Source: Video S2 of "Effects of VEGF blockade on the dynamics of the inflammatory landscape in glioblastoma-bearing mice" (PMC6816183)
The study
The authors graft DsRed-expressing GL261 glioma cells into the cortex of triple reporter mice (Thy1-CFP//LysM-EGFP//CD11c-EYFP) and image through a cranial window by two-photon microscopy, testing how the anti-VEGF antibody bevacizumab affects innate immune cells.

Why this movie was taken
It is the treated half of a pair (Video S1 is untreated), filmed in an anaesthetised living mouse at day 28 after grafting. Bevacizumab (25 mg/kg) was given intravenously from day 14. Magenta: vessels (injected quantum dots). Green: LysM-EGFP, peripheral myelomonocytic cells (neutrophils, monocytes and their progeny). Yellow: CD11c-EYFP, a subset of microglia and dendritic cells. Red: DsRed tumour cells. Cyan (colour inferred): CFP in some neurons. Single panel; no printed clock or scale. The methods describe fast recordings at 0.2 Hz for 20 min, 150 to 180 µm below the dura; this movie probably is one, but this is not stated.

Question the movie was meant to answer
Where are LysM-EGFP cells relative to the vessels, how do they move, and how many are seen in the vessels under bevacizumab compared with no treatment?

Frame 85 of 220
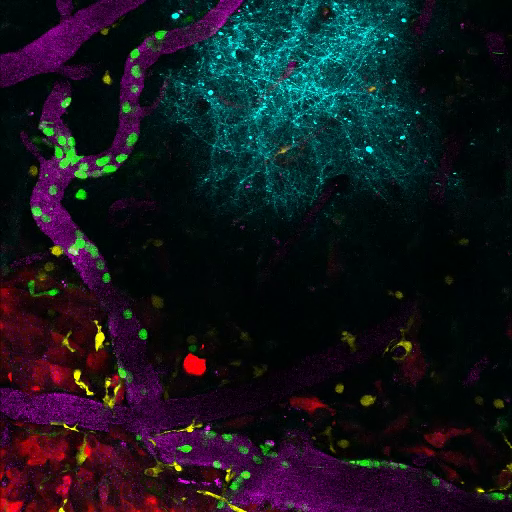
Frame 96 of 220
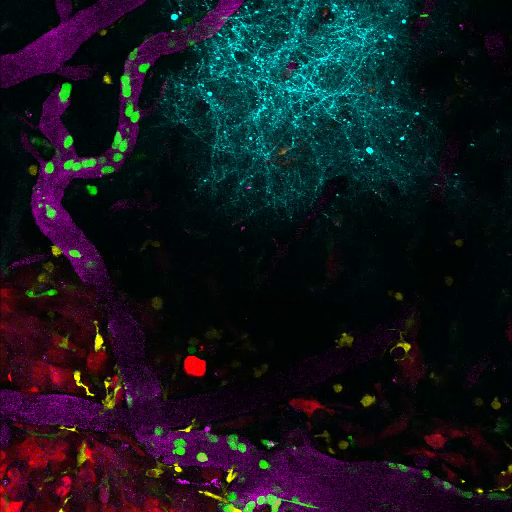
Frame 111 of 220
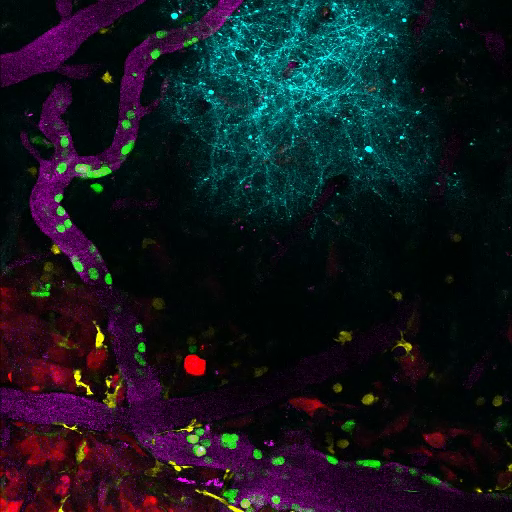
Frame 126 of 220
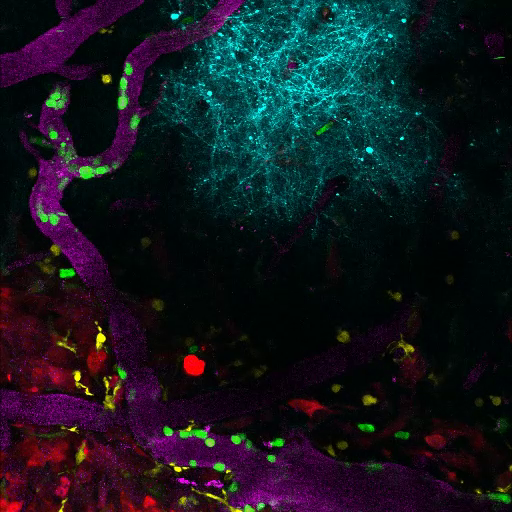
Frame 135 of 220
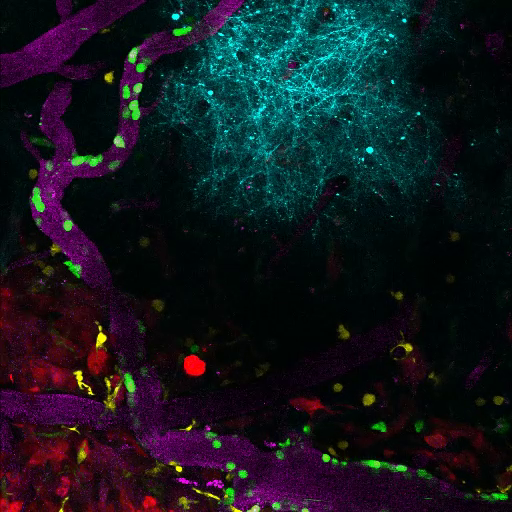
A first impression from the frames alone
Slender LysM-EGFP cells lodge repeatedly at the same site and angle in an unseen microvessel. The frames show slender EGFP cells at nearly the same place and orientation at 63-82, 126, 167-169 and 206. They hold or shift about a body length, then vanish. The notes treat each as a separate transit, but the repeat points to one preferred path. Neutrophil stalling in brain capillaries is known from other disease models. Inference: this is a recurrent capillary stall site in peritumoral cortex, on a segment that carries little visible quantum dot (narrow, poorly perfused or just off plane). It could reduce local flow to the arbor. A tissue track is less likely because the cells appear and disappear abruptly.

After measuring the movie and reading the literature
White cells repeatedly enter and briefly plug one capillary
In a mouse brain next to a treated tumour, green immune cells entered the same tiny forked blood vessel at least twelve times in one movie, staying in view for more than one frame in five of these, and in two or three of the longer visits the dye beyond them brightened, as if fewer red blood cells were getting through.

Two things must be said first. Red-cell flow was never measured here, and no untreated or tumour-free movie shows a comparable capillary, so neither a lasting block of flow nor a treatment effect can be tested.

The first reader saw slim green cells return to one slanted place in the neuronal arbor. That is right. After alignment the cells lie on one thin line at nearly one angle, and together draw a small Y. With exact repeat frames removed, the trunk is occupied in 26 of 176 frames, in 12 runs. Seven runs last one frame and look like plain passages; five last two or more. Only one shows a single cell clearly held: from 63 to 68 it creeps about 3 pixels in at least 20 s, if the stated 0.2 Hz applies. The 63-82 span is several episodes, not one.

The vessel is not unseen. A thin quantum-dot line follows the same axis and shows in the authors' Figure S2B. It is a perfused, forked capillary.

I also measured dye in parts of the trunk free of cells. It is higher when a cell is present (12.2 against 3.6), while three nearby vessels and an off-vessel line do not change. The rise is strong around 33-43 and 60-70 and small at 166-170; at 71-82 and 126-130 it lies within the scatter, and single passages at 147, 158 and 206 give none. The effect survives removal of the two strong episodes (2.8, P=0.007) but not after frame 100 (1.1, P=0.08). Only 9 of 27 usable cell frames are dye-high, and 6 of 15 dye-high frames have no cell in view. CFP texture is unchanged, so a focus shift is unlikely. A held white cell keeping red cells out of the segment beyond it would explain the strong episodes, but a flow change of other cause would too; I put it at even odds.

So the recurrent path is shown, brief lodging is shown once and likely more often, and harm to the arbor is not shown. One related study saw no hypoxia from stalls under isoflurane. LysM-EGFP cannot separate neutrophils from monocytes.

The passages read in the source paper give counts of travelling cells, not lodging. Elsewhere, repeated stalls of the same capillaries and leukocytes causing them are known. What is left as new is the setting, in one segment of one mouse: an ordinary event in a new place, of modest interest.

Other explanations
1. Ordinary transits caught by chance: fits the 7 of 12 single-frame runs, where dye does not clearly rise, and perhaps trains of different cells in 71-82. It does not fit 63-68. As the account of all but that one episode: 20%.

2. Changes in local flow or haematocrit with another cause, which both slow cells and raise plasma dye: fits the 6 of 15 dye-high frames with no cell, and the high dye at 36 and 40. It cannot be excluded without red-cell data, and could also reflect a plug outside the imaged volume. 30% for the dye effect.

3. Focus change: should move neighbouring vessels and CFP texture; they do not change (0.957 v 0.957; controls flat). A very local shift is not excluded. 8%.

4. Green bleed into red: cell-free pixels were used, and cells at 147 and 206 give no rise. Under 5%.

5. Crawling through tissue: a dye-filled line on the axis and abrupt entry and exit argue against it. 2%.

6. One patrolling monocyte: two or more cells at once and long empty gaps argue against it. 5%. Cell type cannot be told.

7. Repeated frames: real, inflate apparent dwell by 5/4; removed.

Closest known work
Nearest, PMC10495839 (opened): Bessel-beam two-photon of mouse cortex, young, aged and stroke; most stalls last under 8 s and a subset of capillaries stalls repeatedly; neutrophils are suggested for longer stalls. Same: brief, recurrent events in one segment. Differs: stalls read from red-cell shadows, no tumour, no anti-VEGF.

PMC11537984 (opened): labelled neutrophils and monocytes seen stalling in capillaries of Alzheimer model mice, mainly near the venule end. Same: a leukocyte identified in the segment. Differs: disease.

PMC12340613 (opened): stalls recur in the same capillaries and lower local oxygen in awake mice; no hypoxia under isoflurane.

PMC4872227 (opened): GL261 in LysM-EGFP//CD11c-EYFP mice; EGFP cells in circulation and tumour vessels; no capillary stalls in passages returned.

PMC11387418 (opened): glioblastoma three-photon; none in passages returned.

PMC5919759 (abstract only): VEGF signalling and the fate of obstructions over 20 min. PMC6508667 (not available).

Left as new: only the setting, one capillary in bevacizumab-treated glioma-bearing cortex, and a tentative dye rise.

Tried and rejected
No visible vessel: rejected. One continuous stall over 63-82: rejected, several episodes. A tight link of dye to cells throughout: rejected; 9 of 27 cell frames are dye-high, and there is no significant effect after frame 100. The dye label fades through the movie, which may hide later rises but cannot be used as support. Drift, repeated frames, focus and bleed-through were checked. The first dye comparison, not detrended or masked, was replaced. The untreated S1 comparison was not usable.

